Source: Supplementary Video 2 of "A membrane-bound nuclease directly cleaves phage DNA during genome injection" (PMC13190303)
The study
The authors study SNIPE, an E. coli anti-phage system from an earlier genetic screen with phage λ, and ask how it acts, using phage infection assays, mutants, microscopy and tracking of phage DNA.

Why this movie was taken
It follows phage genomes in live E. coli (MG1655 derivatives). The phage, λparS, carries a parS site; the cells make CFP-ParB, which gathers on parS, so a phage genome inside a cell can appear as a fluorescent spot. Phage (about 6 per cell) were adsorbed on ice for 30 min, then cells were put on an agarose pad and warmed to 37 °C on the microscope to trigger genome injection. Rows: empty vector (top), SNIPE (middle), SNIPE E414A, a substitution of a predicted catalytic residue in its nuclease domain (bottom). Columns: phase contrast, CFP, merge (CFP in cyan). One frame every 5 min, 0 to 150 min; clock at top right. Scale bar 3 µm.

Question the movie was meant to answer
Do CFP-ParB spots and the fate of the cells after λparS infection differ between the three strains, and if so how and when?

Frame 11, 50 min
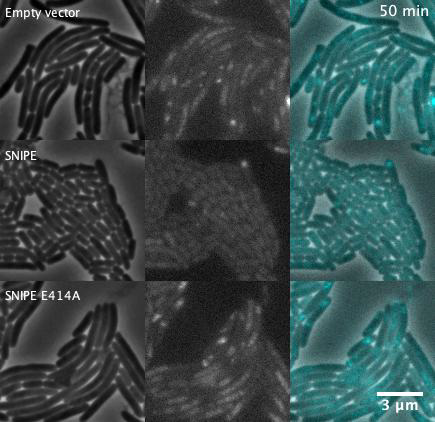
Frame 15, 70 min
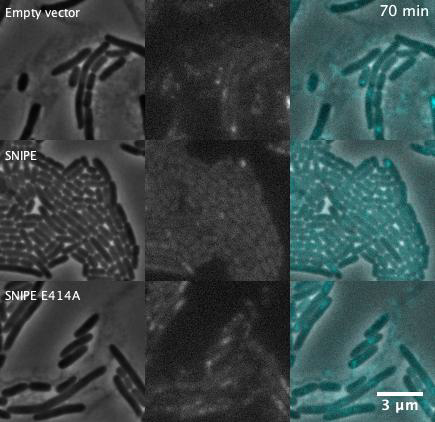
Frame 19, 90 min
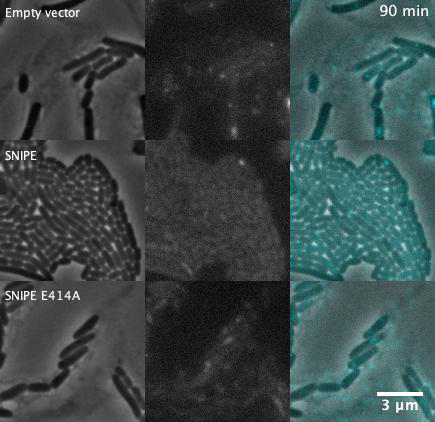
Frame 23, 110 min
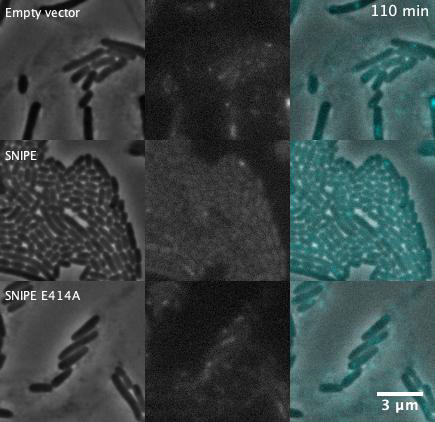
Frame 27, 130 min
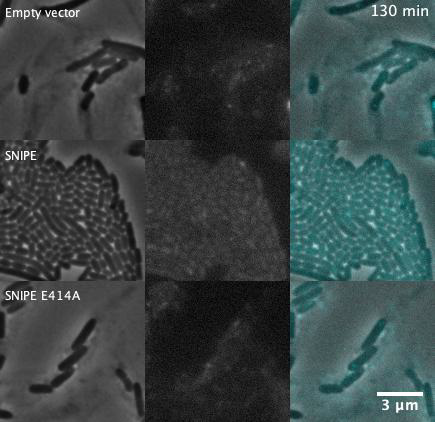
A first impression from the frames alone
Phage genomes become visible in rare SNIPE cells 35-55 min after warming, before any visible lysis in that field. Seen: a ParB signal appears at 35-40 min in the separate rod, at 50-55 min in the interior rod and at 55 min in the marginal rod. The first apparent SNIPE lysis in view is at 80-85 min. Known: λ was pre-adsorbed on ice, and in the permissive fields ParB spots appear mostly by 5-10 min. Inference: these late genomes need an explanation other than progeny from lysis seen in this field. Phage could inject late, progeny could arrive from outside the field, a genome could be hidden from ParB until it is repaired or copied, or SNIPE could fall below a protective level in single cells.

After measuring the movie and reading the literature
Some phage genomes enter protected bacteria late
In one field of bacteria carrying the SNIPE defence, five phage-DNA spots first appeared 15 to 55 minutes after warming, before any burst was seen there, and at least three of those five cells later burst; late entry of leftover phage is the likeliest cause but was not tested.

SNIPE cells mostly keep lambda DNA out, but a few let a genome in, and in this field some genomes become visible late. What could decide why, capsid labels, neutralised free phage or SNIPE levels, was not recorded, so the cause is untested.

The observation holds for 3 of 3 named cells. The separate rod gains a spot at 35 min, the interior rod at 50 and the marginal rod at 55; each rises from background and lasts many frames. The separate rod is partly outside the crop at onset. No lysis is seen in this crop before 80-85 min.

The framing needs correcting. Two more clear spots start at 15 and 20 min, and one is faint at 10 and strong at 20 min. Onsets spread over 0-55 min. Of the five at 15-55 min, three cells lyse, one probably does and one shows no lysis to 115 min. The apex-rod spot lasts all 150 min without lysis; it may be an aggregate or an arrested genome.

The intervals from spot to lysis are about 50, 60 and 75-80 min, plus a probable 80. Permissive cells, mostly marked by 5-10 min, lyse mainly at 55-60 min (empty vector) and 70-90 min (E414A). A late spot therefore resembles the start of an infection rather than a late view of an advanced one; this is inference from few cells.

The nuclease-dead control helps only a little. One E414A cell brightens from background at 20 min to a strong spot at 30-40 min, so late spots can arise without cutting. But rods in that cluster still stand at the end, so productive infection is not shown. A second apparent late E414A spot turned out to be entering the crop, and I withdraw it. The other published SNIPE field marks two infections, both by 10 min.

Progeny cannot easily explain onsets at 15-35 min, because bursts begin near 50 min; they could explain those at 50-55 min. Late entry of input phage remains likeliest, at about 65%. The adsorption assay leaves 1-2% unadsorbed, and earlier lambda work with the same ice step notes ejection times differing by tens of minutes (PMC5303824).

The paper reports rare escape with replication and lysis and counts foci at 5 min; I found no onset times in its text, the relevant figures, supplement or review file. Neither other movie can test it. What remains new is small: five SNIPE cells in one field whose spots a 5-min count would miss.

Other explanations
1. Progeny from earlier bursts outside the crop: about 12%. Onsets at 15, 20 and 35 min (3 of 5) precede the first permissive lysis at about 50-55 min and the earliest lysis marked for SNIPE (just after 50 min, Extended Data Fig. 3a). Onsets at 50 and 55 min (2 of 5) remain compatible. Bursts out of view are not directly excluded.
2. Genome inside but hidden from ParB until copied or repaired: about 10%. For: no capsid timing. Against: an expressing hidden genome should lyse the cell soon after it becomes visible, but intervals are 50-80 min; one E414A cell shows a late spot without nuclease activity. A hidden and silent genome is not excluded.
3. Low SNIPE level in single cells: untested, no SNIPE label. It explains which cells escape, not alone why late; it can combine with the best account.
4. ParB aggregates, focus change or noise: about 10%. Unlikely for the three named cells, which persist and then lyse; possible for the apex spot and the 15-min spot. Uninfected empty-vector cells have no foci (Fig. 2c); uninfected SNIPE cells are not shown.
5. Spot moving in from outside the crop: about 3%, for the separate rod only. The withdrawn E414A case shows this does happen in this movie.

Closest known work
Nearest: PMC5303824 (opened, passages): single-phage lambda DNA tracking after 30 min on ice; says ejection timing may vary up to tens of minutes (citing earlier work) and shows labelled phage DNA appearing late. Same: late-appearing lambda DNA. Differs: no defence system. Left as new: only the timing of escapes in five SNIPE cells.
PMC13190303 (opened): same experiment; reports rare escape and lysis, not late onset.
PMC6122950 (opened, passages): in vitro desynchronised lambda ejection; delays of seconds to minutes, no cells.
PMC3509688 (opened, passages): reversible then irreversible LamB binding.
PMC7393140 and PMC5300877 (opened, passages): lambda DNA imaging; the passages read give no late-onset count.
PMC9757035 (abstract only): cell-to-cell variation lets phage into restriction-modification cells; relevant to rival 3.
PMC10561596 (abstract only): single-cell variability of CRISPR interference.

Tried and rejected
- Automatic births (new spot, none within 8 px in two prior frames): finds the 15- and 20-min SNIPE spots but misses all three named cells, so it failed its positive control and is not used for rates.
- E414A 40-min birth: rejected as a spot entering the crop.
- E414A second candidate (205,362): amplitude 26-53 from 25 to 45 min, gradual and crowded; not counted.
- Falling spot counts in permissive rows: signal turns diffuse, so not a measure of genome loss.
- Video 3 as a no-phage control: foci are prophage. Video 1: no CFP.
- Progeny as a general cause: disfavoured on timing for 3 of 5 onsets.

